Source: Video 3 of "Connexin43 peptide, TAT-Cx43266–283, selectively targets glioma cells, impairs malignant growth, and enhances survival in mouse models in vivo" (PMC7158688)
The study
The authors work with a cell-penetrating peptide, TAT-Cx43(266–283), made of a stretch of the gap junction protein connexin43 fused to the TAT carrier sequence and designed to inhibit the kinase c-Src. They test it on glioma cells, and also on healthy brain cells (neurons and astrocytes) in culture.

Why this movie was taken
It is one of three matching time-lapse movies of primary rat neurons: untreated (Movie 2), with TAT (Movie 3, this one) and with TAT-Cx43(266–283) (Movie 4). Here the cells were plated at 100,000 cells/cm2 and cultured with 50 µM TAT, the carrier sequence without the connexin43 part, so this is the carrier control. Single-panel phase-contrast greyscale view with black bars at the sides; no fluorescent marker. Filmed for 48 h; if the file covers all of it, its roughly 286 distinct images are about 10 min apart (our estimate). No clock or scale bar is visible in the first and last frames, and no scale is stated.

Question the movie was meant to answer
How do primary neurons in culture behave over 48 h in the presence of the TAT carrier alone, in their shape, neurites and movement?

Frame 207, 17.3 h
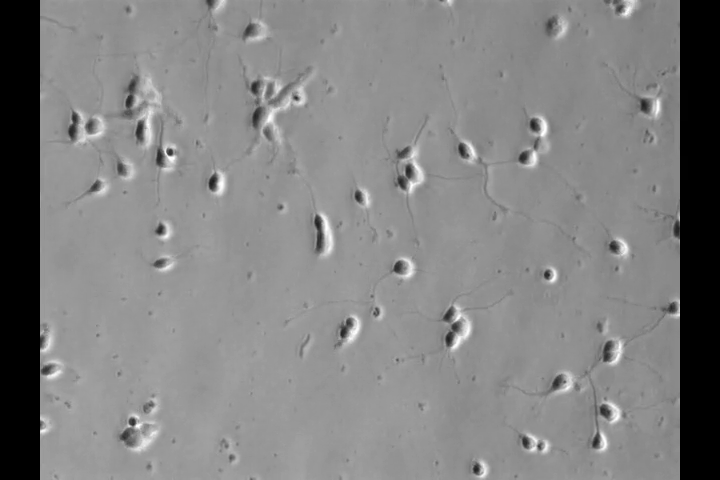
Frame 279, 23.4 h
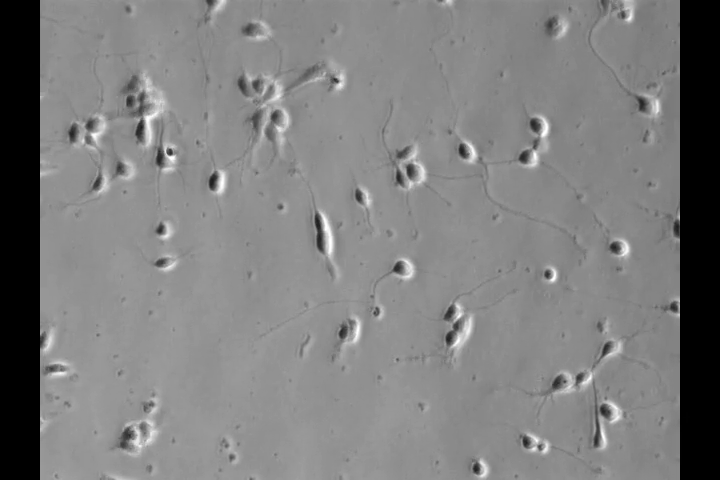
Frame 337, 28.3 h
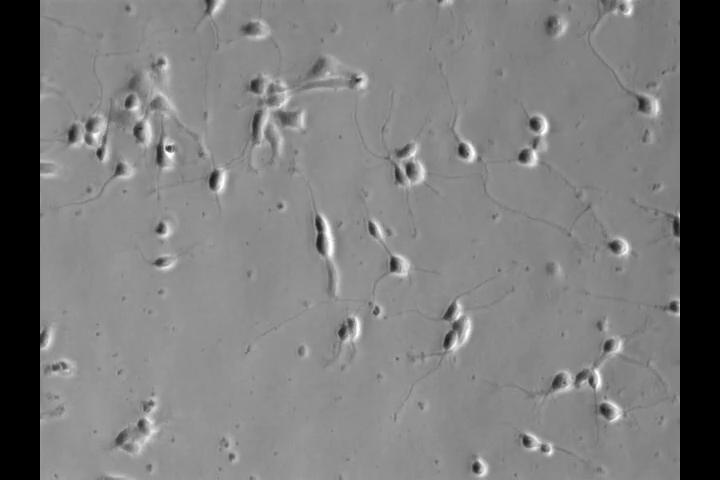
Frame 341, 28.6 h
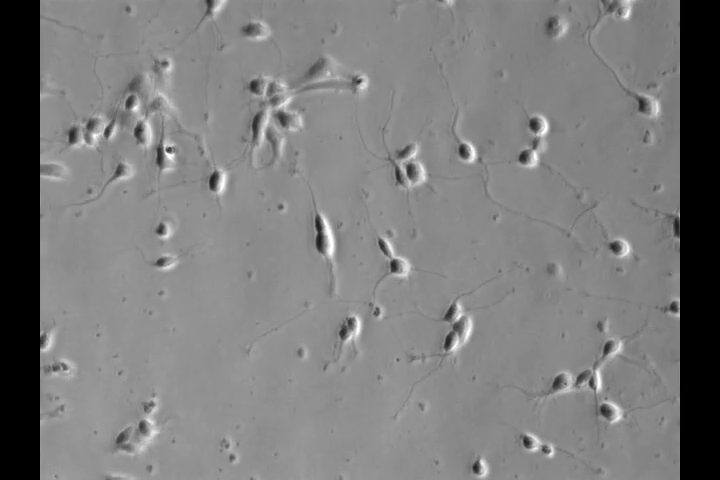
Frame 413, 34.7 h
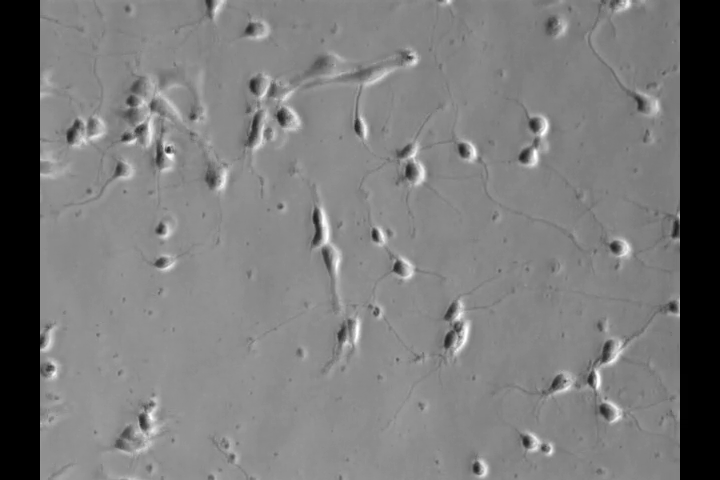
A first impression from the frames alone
One soma repeatedly commutes between the same neighbours along shared processes. Seen: one small soma leaves its partner for the neuron above by about 14 h, returns near 16 h, and then shuttles between the upper, left and right-edge neurons until shortly before it rounds up at about 46.5 h. Soma translocation is usually described as directional, so repeated reversals on one track are unusual. Inference: tension may alternate between opposed processes, with adhesion at neither end strong enough to hold the cell; centrosome or motor polarity may flip at each reversal. Passive elastic recoil is another option.

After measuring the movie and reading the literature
One young neuron shuttles between the same neighbours
In a dish of young rat brain cells, one small cell body slid back and forth along one track between the same neighbouring cells, making five complete return trips in about 26 hours and starting a sixth; what makes it turn round could not be determined.

In the lower right of this TAT-control movie, a small spindle-shaped soma shares a thin track with three near-stationary neighbours: left (L), upper (U) and right-edge (R). A kymograph along the track shows one bright band leaving L and returning again and again. From 14.0 h there are six excursions; five of six are complete round trips, two of six reach R, and the sixth ends with the cell rounding up beside U. Stays at L last 0.6-4.7 h, with no fixed period. The neighbours keep their places, and at the edge the cell stays partly visible before sliding out again, so this is almost certainly one commuter, not an exchange. The neighbours jitter by less than 1 px SD, and turns do not coincide with global image changes (2 of 17, p = 0.23). The observation is confirmed, and starts earlier than reported.

What makes the cell turn is not settled. A thin process beyond U is longer when the soma is forward: its signal near R follows soma position (rho 0.64). By eye it grew before three departures and collapsed before one return. But a direct event-by-event test did not bear out precedence: 3 of 6 departures (4 of 6 in the far band) and 3-4 of 4 returns had the right sign, no better than random times, with two departures clearly opposite. The sample is small, so the order of process and soma is simply undetermined. Whether the process belongs to the commuter is also inferred, because U hides the junction. I favour ordinary bipolar migration with polarity reversals on a one-dimensional track (about 55%), with recoil or tug-of-war close behind (about 30%): both measured returns outpaced the first outward leg, yet another outward leg was as fast as one return. Tension, adhesion, centrosome and motor polarity cannot be tested in phase contrast.

The behaviour is not peculiar to this cell or to TAT. Smaller repeated reversals occur in cells of the untreated movie, the TAT-Cx43 movie and elsewhere in this movie. These were hand-picked, so no frequency or treatment comparison is claimed.

The source paper mentions only similar 'neuronal motility', and Figs 1, 2, S2 and S3 show no neuronal movement. Nearest in print, cultured MGE interneurons glide forwards and backwards in small chains and often reverse; reversal by selecting a new leading process is also described. What remains new is the amplitude and day-long return to the same neighbours in one cell: a clean, long example of a known kind, of modest interest.

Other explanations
1. Passive elastic recoil or tug-of-war between opposed processes, the reader's idea (about 30%, may combine with the above). For: both measured returns (64, 118 px/h) are faster than the first outward leg (19); process change often coincides with or follows soma motion. Against: another outward leg ran at 71 px/h and stays last hours. Needs laser cutting; cannot be run.
2. Bipolar glial precursor rather than a neuron: a separate identity question, about 25%, compatible with either mechanism. For: small, spindle-shaped, very motile. Against: E17.5 forebrain culture, looks like its neighbours. No marker in the movie.
3. Centrosome or motor flip at each turn: untestable here; in published interneurons the centrosome often stays at one pole through a reversal (PMC4522564).
4. Cells exchanging places: under 5%.
5. Drift, disturbance or splice: under 1%.
6. TAT effect: under 5%; reversals also occur in the untreated movie, though rates were not compared.

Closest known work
Nearest: PMC4522564 (passages opened). Cultured MGE interneurons on laminin form short chains with 'small amplitude forwards and backwards gliding movements'; they frequently reverse on N-cadherin and laminin, with nuclei moving alternately forward and backward. Same: repeated reversals and cell-contact dependence. Differs: explant cells on defined substrates. Left as new: one cell revisiting the same neighbours over about 26 h with amplitude about 8 soma diameters.
PMC10695954 (passages opened): polarity reversals when a new leading process is selected and the former retracts; marginal in controls, frequent with ciliary cGMP buffering. A possible mechanism, not tested here.
PMC3522601 (passages opened): Schwann soma reverses after front collapse, in about 12-14% under control gradients. Different cell.
PMC11790904 (abstract and passages): leading process extension triggers somal translocation in olfactory interneurons. My timing test did not confirm this order here.
PMC3236753 (abstract and passages): multidirectional interneuron migration in neonatal cortex; no single-track shuttling in what I read.

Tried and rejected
Process-leads-soma: not supported by the event test (departures 3/6, 4/6, 3/6 and returns 4/4, 3/4, 3/4 of the right sign in bands A, B and A-to-B; p = 0.19-0.74). My earlier draft's claim of precedence, read by eye from a check, is withdrawn. Periodicity: stays at L 0.6-4.7 h. Disturbance-locked reversals: 2 of 17 versus 1.0 expected. Cell exchange at the edge: cell stays partly visible. Uniqueness: smaller reversals in Movies 2, 3 and 4. Recoil as sole cause: one outward leg as fast as a return. Ridge tracking failed beside U and at the edge; points set by eye from checks. Searches for oscillating OPCs, granule cells and cultured somata found nothing closer.

